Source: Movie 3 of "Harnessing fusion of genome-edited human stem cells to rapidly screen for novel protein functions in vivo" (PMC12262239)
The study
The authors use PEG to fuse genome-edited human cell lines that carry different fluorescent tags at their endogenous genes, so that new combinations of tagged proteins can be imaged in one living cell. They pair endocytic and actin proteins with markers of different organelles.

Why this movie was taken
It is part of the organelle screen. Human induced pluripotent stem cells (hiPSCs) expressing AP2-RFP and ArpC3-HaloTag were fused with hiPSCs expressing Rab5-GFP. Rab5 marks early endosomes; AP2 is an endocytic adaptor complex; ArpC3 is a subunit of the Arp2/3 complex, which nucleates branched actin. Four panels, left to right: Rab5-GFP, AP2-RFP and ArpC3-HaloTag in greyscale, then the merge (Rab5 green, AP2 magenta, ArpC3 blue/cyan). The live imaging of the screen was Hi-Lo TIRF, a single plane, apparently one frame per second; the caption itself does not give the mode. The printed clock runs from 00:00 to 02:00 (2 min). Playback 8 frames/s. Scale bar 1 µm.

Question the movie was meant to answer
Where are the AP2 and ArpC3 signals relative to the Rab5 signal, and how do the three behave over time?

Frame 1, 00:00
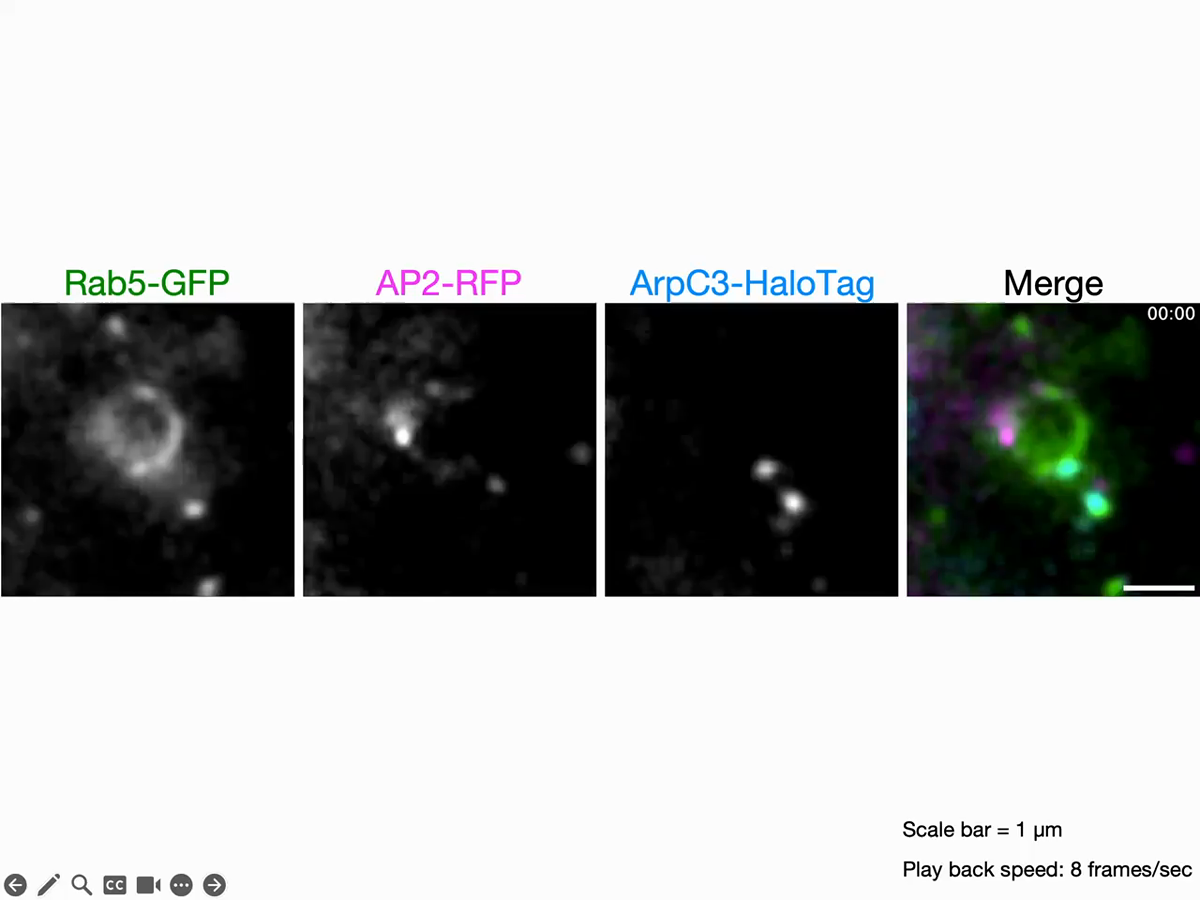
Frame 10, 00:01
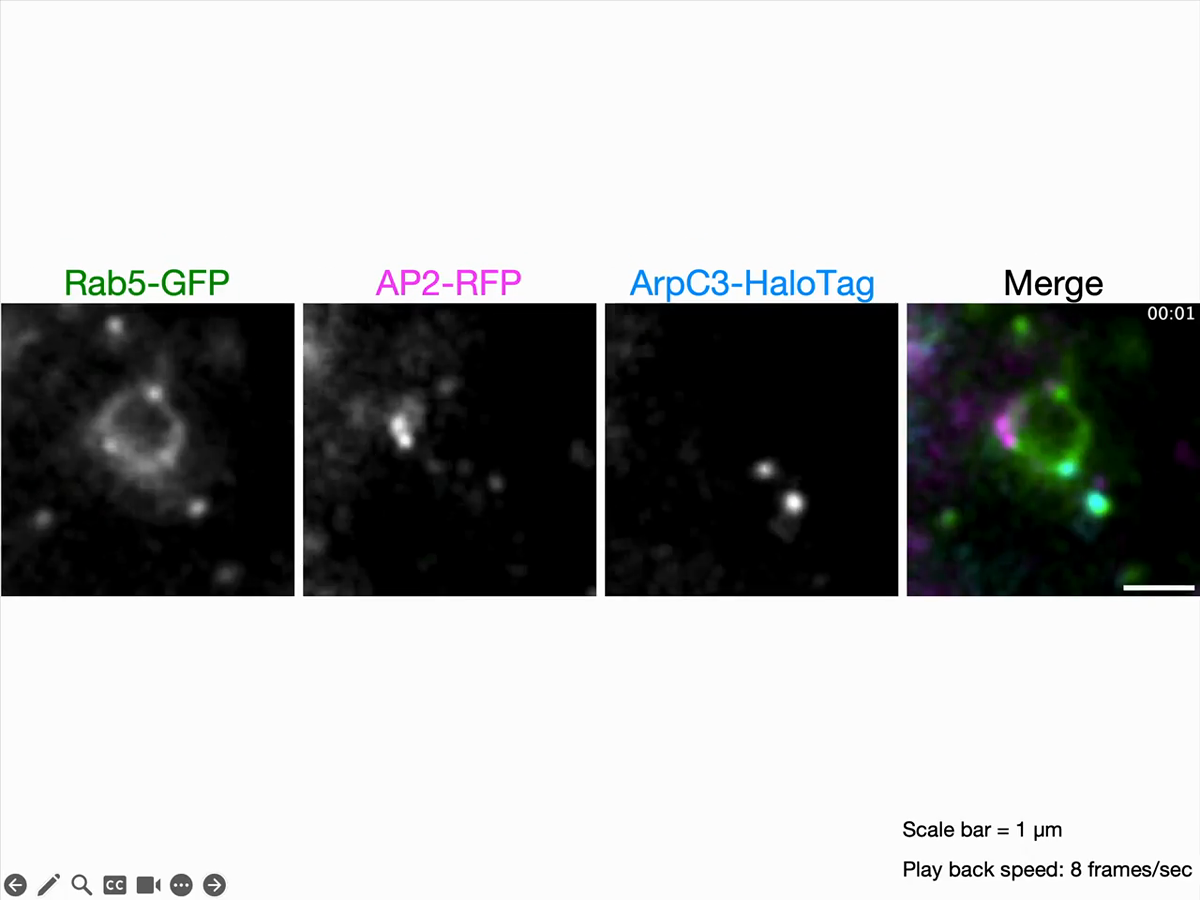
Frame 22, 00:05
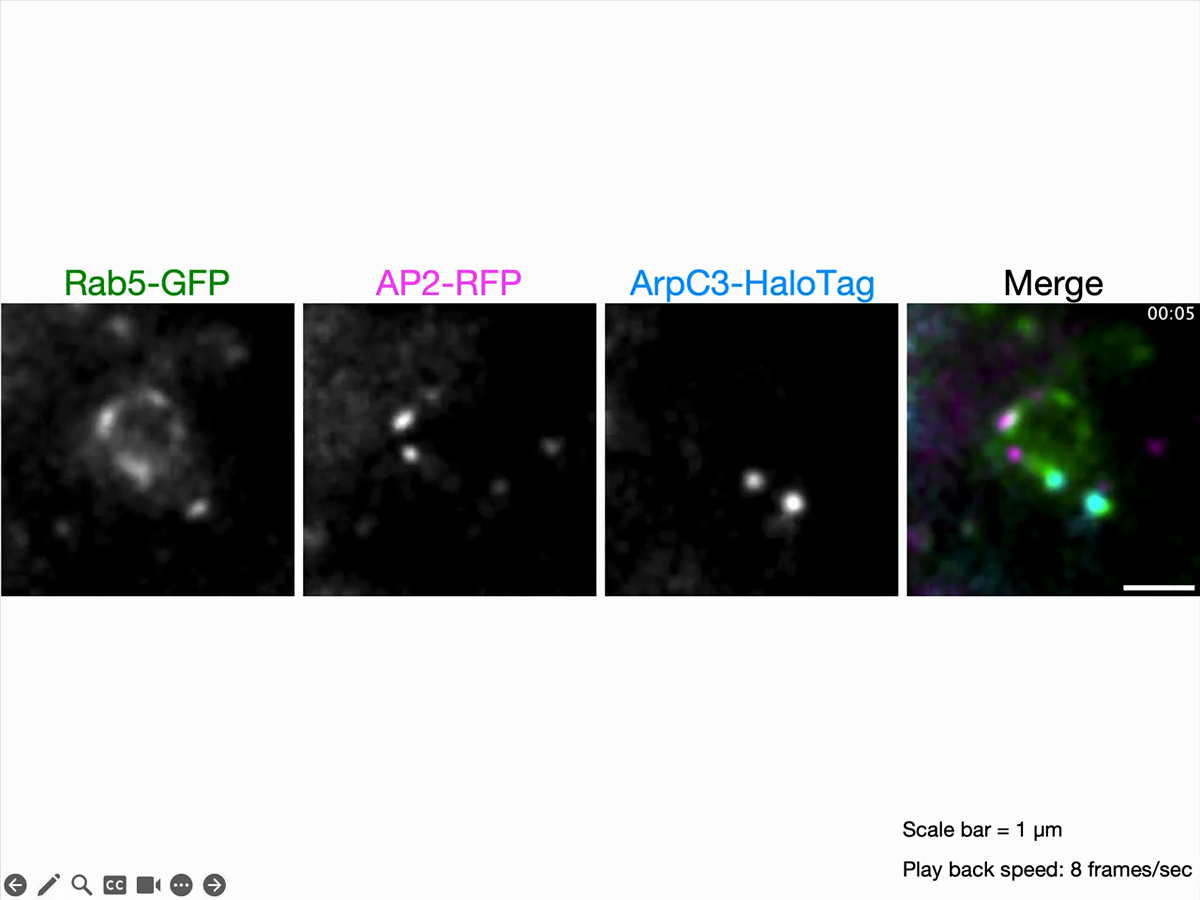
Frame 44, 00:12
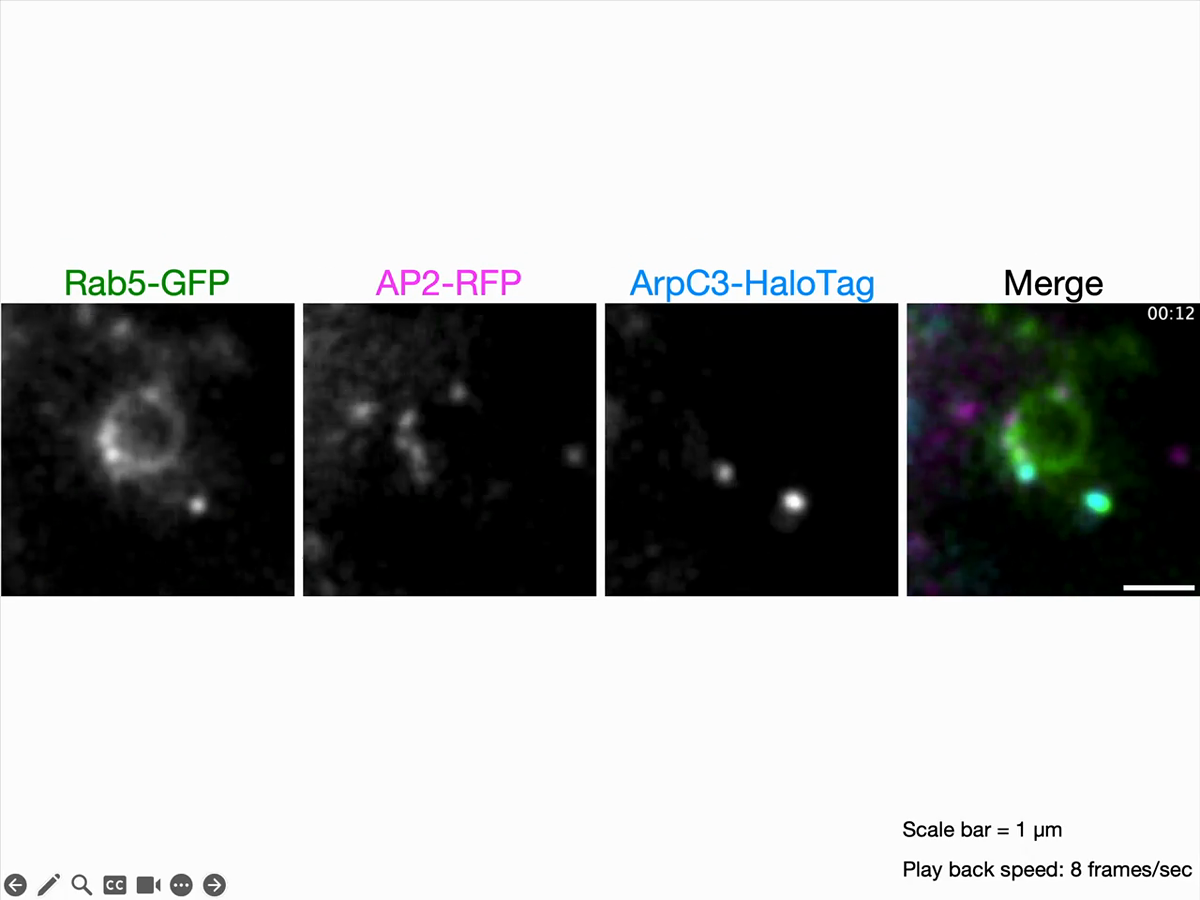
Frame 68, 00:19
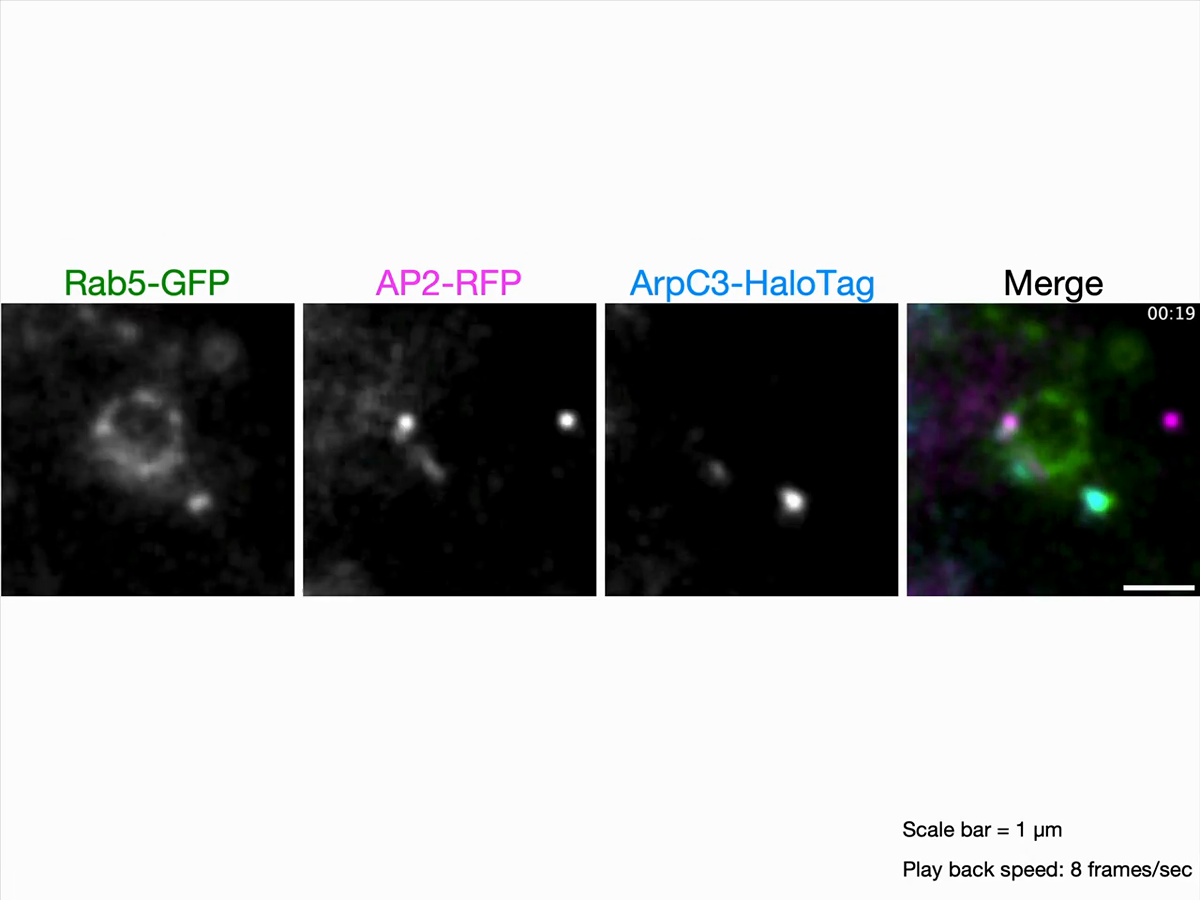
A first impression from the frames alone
AP2 repeatedly occupies and travels along the limiting membrane of a Rab5 early endosome. Seen: compact AP2 spots recur on or just outside the Rab5 ring for two minutes, travel along its curve (about 0.5 µm in 3 s around 01:39-01:42), share sites with Rab5 concentrations, and are not seen inside the ring. They shift with the endosome near 01:00 and 02:00. Known: AP2 binds PI(4,5)P2-rich plasma membrane and normally leaves around uncoating, before Rab5 fusion, so lasting AP2 on a Rab5 membrane is unexpected. Inference: either coated vesicles keep AP2 while docked and rolling on the endosome, or AP2 assembles on the endosome itself, for example in a recycling or PI(4,5)P2-containing domain. Pits that happen to lie beside the endosome fit the curved motion less well.

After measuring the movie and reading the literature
AP2 spots slide around one Rab5 endosome
On the one Rab5 endosome filmed, bright spots of the endocytic adaptor AP2 were seen just outside its edge in 120 of 121 seconds and slid around it; whether they are docked vesicles, coats built there or pits on an adjoining surface membrane was not tested.

A cell takes in cargo through pits coated with clathrin and AP2, and AP2 is expected to leave before the vesicle joins a Rab5 early endosome. Movie 3 shows one Rab5 endosome, about 1 µm wide, in a fused human stem cell. Everything below is about that one endosome. The tests that would settle the cause (3D position, a surface-membrane marker, clathrin, dynamin, a lipid probe, more endosomes) cannot be run here.

AP2 is at its edge. I fitted the ring from Rab5 alone and detected AP2 separately. A rim spot is present in 120 of 121 seconds; 285 of 528 detections are at the rim and none well inside; 0 of 156 shifted rings collects as many. Spots move around the rim far more than towards or away from it, about 17-fold in mean square displacement at 12 s, though part of the outer limit comes from how rim tracks were chosen. The quoted move is there, about 0.45 µm in 3 s, but other spots turned with it for one of those seconds. Thirteen rim tracks last 8 to 56 s, with uncertain links.

Do the spots follow the endosome? Partly. Radial spread widens when the ring is taken from another time, and sideways steps correlate (r 0.30-0.40) while two off-endosome spots do not share the motion. Against this, vertical steps do not correlate (0.03-0.10), and the rim count hardly falls with time-shifted rings (262-278), since the ring barely moves. The claim that AP2 shares sites with Rab5 bright spots fails against controls.

What the spots are is untested. They sit about 80 nm outside the Rab5 peak, as a docked vesicle or an outward coat would. Of 10 tracks starting after the first two seconds, 5 start dim with no predecessor, 3 had signal there already, and 1 had a bright spot outside beforehand. Brightness jumps and a single plane make this undecidable. I favour tethered coated vesicles (about 50%); assembly on the endosome, or a young macropinosome with ordinary pits, remain live. The Lamp1 movie is suggestive, with a poor fit.

The paper, the nearest work I opened, already reports AP2 with Rab5, cites this movie and suggests a disassembling coat. Left as new are the position, dwell and motion. By eye, its live 'AP2' montage in Fig. 4A duplicates the ArpC3 montage of Fig. 3A, and resembles the movie's ArpC3 panel; no pixel match was run, and the journal version could not be read.

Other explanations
1. AP2 assembles on the endosome as coats or buds (about 25%). For: 5 of 10 such tracks start dim with no earlier spot at the site or outside it, reaching half-maximum in 0-4 s. Against: 3 of 10 had signal at the site already (broken links or handovers); brightness jumps several-fold between seconds, so rises may be focus changes; arrival from above or below looks the same. No clathrin, dynamin or lipid marker; ArpC3 does not coincide with AP2 in angle (r -0.06).
2. The ring is a young macropinosome or surface invagination still carrying surface membrane, with ordinary pits on it (about 15%). For: about 1 µm wide, Arp2/3 beside it. Against: strong Rab5 and no visible opening in one plane. Not excluded.
3. Ordinary pits on nearby plasma membrane by chance (about 8%). Against: 0 of 528 detections inside, 0 of 156 shifted rings match, radial confinement, partial co-motion. For: single plane, high rim counts with time-shifted rings, no y co-motion. Membrane wrapped around the vesicle is not excluded.
4. Artefact: bleed-through, drift, display (about 2%). Against: AP2 is spotty while Rab5 is a ring, different radii, weak angular correlation; off-endosome spots do not share the motion. Effects of fusion or polyploidy cannot be tested.

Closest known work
PMC12262239 (source; opened) is the nearest: same association, same movie. Left as new: on this one endosome, the outward radial position, dwell and tangential motion of AP2. Its lysosome visitor and long-lived classes are the nearest behaviour.
PMC5694008 (opened in passages): brain AP-2 coated vesicles with stabilised coats, suggested to travel past early endosomes; biochemical, in synapses, not imaged on an endosome rim.
PMC9337851 (abstract only): clathrin pits forced on intracellular membranes by an artificial hook; here AP2 is endogenous.
PMC7773396, PMC6697732 (abstracts only): PI(4,5)P2 on autolysosomes; different organelle.
Semerdjieva 2008: known only from the source's citation. The journal version PMC12586886 could not be read, so it may add dynamics or correct the figure.

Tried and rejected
First ring fit returned nothing and was replaced. AP2-Rab5 hot-spot coupling: not above controls. Rigid rotation of all spots: weak, and ring-centre error can mimic it. Formation versus arrival: not decidable in one plane. ArpC3 rim enrichment: 16 of 156 shifted rings reached it, because a second bright ArpC3 spot lies nearby. Corrected on review: 'most tracks start dim with no approach' became 5 of 10; the Lamp1 movie is no longer counted as a repeat. Literature searches found no closer case.

